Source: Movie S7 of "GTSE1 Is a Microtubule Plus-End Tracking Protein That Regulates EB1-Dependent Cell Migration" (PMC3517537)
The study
The authors ask where GTSE1 sits in relation to microtubules, which partners and cell-cycle signals control this, and whether it matters for cell migration and focal adhesions. They use cultured cells, frog egg extracts and purified proteins.

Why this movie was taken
It is a cell-free test with purified components. Short microtubule seeds, stabilized with GMPCPP and labeled with rhodamine (presumably the red channel), are held on the glass by anti-rhodamine antibody. Full-length human GTSE1 tagged with GFP (200 nM; presumably green), unlabeled porcine brain tubulin (10 µM) and GTP (1 mM) are added. Newly polymerized tubulin carries no dye of its own. Imaging is by TIRF microscopy at about 35 °C; the methods give one image every 5 s, but playback timing is not printed. There is a single field in the upper left; the grey and black borders are not image data. No clock or scale bar is visible.

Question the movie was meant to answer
Does purified GTSE1-GFP associate with microtubules without other cellular factors, and if so, where along them?

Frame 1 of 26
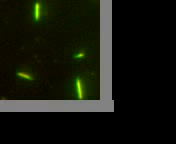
The system is a minimal microtubule assembly reaction. GMPCPP seeds, whose nucleotide is hydrolysed so slowly that their lattice barely depolymerizes, are anchored to the glass and serve as templates. Free GTP-tubulin can add to both ends, usually faster at the plus end. GTP hydrolysis then leaves a GDP lattice behind a GTP-rich cap, and losing that cap triggers shrinkage. The new tubulin is undyed, so an extension can be seen only if GTSE1-GFP binds it. In cells, GTSE1 reaches growing plus ends through EB1. With EB1 and all other cellular factors absent, the test is whether GTSE1 binds tubulin polymer itself, and whether it prefers tips, seed or new lattice.

GTSE1 is already bound: GFP coincides with rhodamine along essentially the full length of four seeds, with no cap-like concentration at one end, while the surrounding glass stays dark. That points to direct lattice binding, probably by many molecules. The GFP-to-rhodamine ratio varies, and the lower-left seed carries relatively less GTSE1. Faint GFP-only stretches beyond some seeds, such as one end of the shortest, may be young GDP-lattice extensions, though blur or channel offset could mimic them. A single frame cannot show growth or binding turnover.

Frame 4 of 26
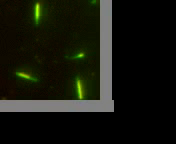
Tubulin is now polymerizing from the seeds, and GTSE1 binds the new lattice as it forms. GFP-only extensions lengthen steadily from one end of the top and lower-left seeds. The shortest seed's extension reaches much farther by the latest frame, so its earlier GFP-only stretch was probably real polymer. Growth mainly from one end suggests plus ends, though polarity is unmarked. The lower-right seed's visible end shows no clear growth.

Because GTSE1 lies along the extensions without a persistent bright tip, its binding does not appear to require the GTP cap, unlike EB1-dependent tip tracking in cells. The extensions are dimmer than the seeds, so GTSE1 may favour the GMPCPP lattice or may still be loading onto young polymer. Alternatively, the antibody holds only rhodamine-labelled seeds, so free extensions can sway out of the TIRF field. That could also explain the shortest seed's faint stretch and isolated distal spot, which is not convincing tip enrichment.

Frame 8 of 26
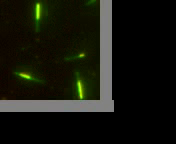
Tubulin keeps adding at the seed ends, and GTSE1 coats the new lattice as it forms. The top and lower-left extensions lengthen further, and the lower-right seed now clearly carries a GFP-only extension, so its slight halo in the earlier note was probably the start of growth. The lower-left seed also gains a shorter stretch at its opposite end. This asymmetry fits a fast plus end and a slow minus end, though polarity remains unmarked. The shortest seed's extension gains little net length: its outer part fades through frame 6 and brightens again by frame 8 while the filament pivots slightly, as expected for polymer anchored only through its seed. Its tip may have paused or briefly lifted away.

GTSE1 signal drops sharply at the seed boundary. The lattice just beyond the top and lower-left seeds is brightest around frame 6 and has lost about a third of its GTSE1 signal by frame 8, while the seeds do not dim. That argues against slow loading, and against bleaching or GTSE1 depletion as the only cause. GTSE1 may bind less well as the GTP lattice hydrolyses to GDP, which would also fit the brighter GMPCPP seeds, but a longer extension tilting out of the TIRF field would look similar. No growing end holds a lasting bright cap, so GTSE1 alone still behaves as a lattice binder.

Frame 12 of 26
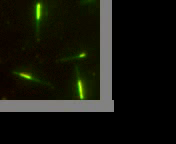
Tubulin addition continues at the faster-growing end of all four seeds, and GTSE1 occupies the new lattice as it is built. No extension shows lasting shrinkage, so the caps have probably held so far. The shortest seed's extension is now clearly longer, so its earlier standstill was a temporary pause or the tip being out of view. The lower-left seed's opposite end gains only a little, again as a minus end would.

GTSE1 signal fades toward the tips of the top and lower-left extensions, the reverse of tip tracking. The shortest seed's extension differs: at frame 9 its outer part is briefly brighter than the lattice behind it, but by frame 12 it is nearly even along its length, so there is no lasting cap. Flexing can explain both patterns. The lower-left extension loses up to about half its signal at frame 11 and recovers much of it one frame later, faster than it grew, as polymer leaving and re-entering the TIRF field would. A filament at the upper-right edge likewise swings and dims from one frame to the next. The faint dots near the top and lower-left tips were there before the polymer reached them, and the top one carries rhodamine, which the new lattice lacks, so they are not GTSE1 caps.

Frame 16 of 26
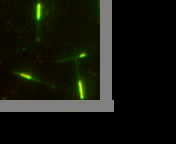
Tubulin addition is now clearest on the lower-right seed, whose GTSE1-coated extension lengthens steadily until it meets the shortest seed's extension. The two keep a nearly perpendicular angle, with no visible zippering or strong GTSE1 build-up where they meet. This brief contact therefore gives no sign that GTSE1 bundles microtubules, although the filaments may lie at different heights and only appear to touch.

The top and lower-left extensions now trace more continuously to the dots at their far ends, and GTSE1 signal at both dots has nearly doubled since frame 12. The dots stay put and predate the polymer's arrival, so they more likely mark surface specks that the polymer now overlaps or rests on than GTSE1 tracking a moving tip. The shortest seed's extension gains little length and the lower-left seed's opposite end gains none that is clear, so growth is uneven between ends. No extension shortens appreciably, and GTSE1 remains strongest on the GMPCPP seeds and weaker along the new lattice, whether through lattice preference or extensions lifting from the glass.

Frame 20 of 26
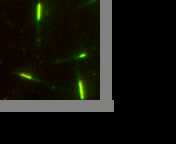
Tubulin adds modestly at two ends, and the clearest behaviour is mechanical: GTSE1-coated polymer moves freely wherever the antibody does not hold it. The filament at the upper-right edge sweeps progressively through a wide angle, as a microtubule pivoting about an attachment outside the field would, driven by Brownian motion or flow.

The lower-left extension's outer half loses about 40% of its signal at frame 17 and stays dim. It does not fall to background, so polymer is probably still there and partial lift-out explains the fade better than a catastrophe. Its distal dot meanwhile stays in place and brightens further. An immobile spot is not a tip-tracking cap, but a bare speck should not brighten either, so the polymer may be caught against the glass there. The top extension now reaches faintly past its own dot, which did not travel with the tip.

The shortest seed's extension gains a little length, and a bright spot appears near its tip at frame 19. A fainter stationary speck was already at that place, so overlap again explains it better than a cap. The lower-right extension dims toward the crossing without aligning with its neighbour, and no tip appears beyond it, so there is still no sign of GTSE1-driven bundling; growth may have stalled at the contact or continued out of view. The GMPCPP seeds keep the strongest GTSE1 signal, but this flexing means lift-out probably contributes to the dimmer extensions.

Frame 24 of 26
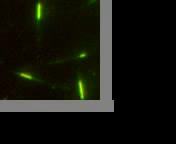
Tubulin is still adding at some ends, while polymer elsewhere is probably lifting from the glass. The shortest seed's extension clearly lengthens and stays coated with GTSE1 without a bright cap. The top extension reaches well past its dot at frame 22, its brightest far stretch so far. The lower-left extension is faintly traceable past its stationary dot, first as a short stretch at frame 21 and then farther by frame 24. Finding it longer soon after it faded makes lift-out the better reading of that fade, and a tip growing beyond the dot further argues that the dot is not a GTSE1 cap.

Between frames 22 and 24 the top extension dims along its whole length, to about a quarter of its signal beyond the dot and little more than half nearer the seed. The lower-right and shortest extensions dim over the same frames, less strongly. Catastrophe, where loss of the GTP cap lets the GDP lattice peel apart, should remove polymer from the tip backward and at independent times. Here the dimming is shared, no tip is seen retreating, and faint signal remains beyond the top dot, so tilting or a change in distance from the glass fits better. The lower-right far stretch is too faint to judge. The GMPCPP seeds remain strongly decorated throughout, so GTSE1 binding itself persists.

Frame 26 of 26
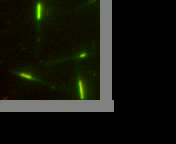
GTSE1-coated polymer remains faintly visible where the last note had it dimming, with only a partial return. The top extension recovers some signal past its stationary dot, still well below its frame 22 level, while its stretch nearer the seed stays dim. The lower-right extension can just be traced toward the crossing, but its gain there is too small to establish a return. The top extension's signal never fell to background, which makes catastrophe followed by regrowth unlikely for it; the lower-right tip remains uncertain. The lower-left extension's stretch beyond its dot fades at frame 25 and partly returns, and the upper-right filament dims and returns, consistent with the same flexing in and out of the TIRF field.

The shortest seed's extension reaches farther again, though faintly, so tubulin is probably still adding there.

By the end, purified GTSE1 has bound microtubules without other cellular factors, along seeds and new lattice, with no persistent tip enrichment. The seeds stay brightest, but flexing leaves a true GMPCPP preference unproven.

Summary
GMPCPP seeds held on the glass template the addition of GTP-tubulin, and GTSE1-GFP binds the polymer directly, making the undyed extensions visible. If each movie frame is one 5 s image, the movie covers about 125 s. At frame 1 (0 s), GTSE1 already coats all four seeds. By frame 8 (about 35 s), every seed carries a GTSE1-coated extension, mainly from one end. The lower-left seed also grows slowly at its opposite end, as expected of a minus end, though polarity is unmarked. By frame 16 (about 75 s), the lower-right extension reaches the shortest seed's extension without visible zippering. The lower-left extension's outer half dims at frame 17 (about 80 s). The top extension reaches well past its dot at frame 22 (about 105 s), then dims along its whole length by frame 24, with weaker dimming of the lower-right and shortest extensions. The top and lower-left signals stay above background and recover only in part, while the upper-right filament swings. Unanchored polymer moving within and out of the TIRF field explains this better than catastrophe and regrowth. The shortest seed's extension still gains length by frame 26 (about 125 s).

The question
Yes, purified GTSE1-GFP associates with microtubules in the absence of other cellular factors; the movie shows this clearly. Frame 1 shows it along whole seeds, while frames 8, 16 and 26 show it along newly grown lattice. This fits later mapping of a microtubule-binding region within GTSE1 in cells (PMC7875487). It is partly answered where GTSE1 prefers to bind. No growing end holds a lasting bright cap, so GTSE1 alone does not visibly track tips. The distal spots on the top and lower-left extensions predate the polymer and stay put while it grows past them; they brighten when it arrives, probably by overlap or contact. Brief or weak tip binding could be missed. Seeds are brighter than extensions throughout, but lift-out prevents a firm claim of GMPCPP preference. The movie contains no EB1, so it cannot test EB1-dependent recruitment.

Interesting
First, GTSE1 signal drops sharply at the seed boundary, and lattice just beyond the top and lower-left seeds is brightest near frame 6 (about 25 s), loses about a third by frame 8 and about half by frame 16, while the seeds do not dim. GTSE1 might sense nucleotide state or lattice ageing; in a similar assay EB1 binds GMPCPP seeds about five times more strongly than GDP extensions (PMC2761489). Unlike EB1 there, GTSE1 shows no lasting tip signal, and lift-out could contribute. Confidence is moderate for the drop and low for ageing. Growing dyed GDP and GMPCPP segments, both anchored, would allow GTSE1 per tubulin to be compared.

Second, no clear catastrophe is seen. GTSE1 might stabilize polymer, but the movie is short, has few filaments and lacks a control. Confidence is low. Dyed tubulin imaged with and without GTSE1 over many minutes would give growth and catastrophe rates.

Third, two GTSE1-coated extensions meet near the shortest seed by frame 16 without aligning or strong GTSE1 build-up, and no tip is seen beyond the meeting point afterwards. GTSE1 may be a poor crosslinker, at least near a right angle, and growth may have stalled there or gone out of view. Confidence is low, as they may not touch. Bundling assays across angles and concentrations would test it.

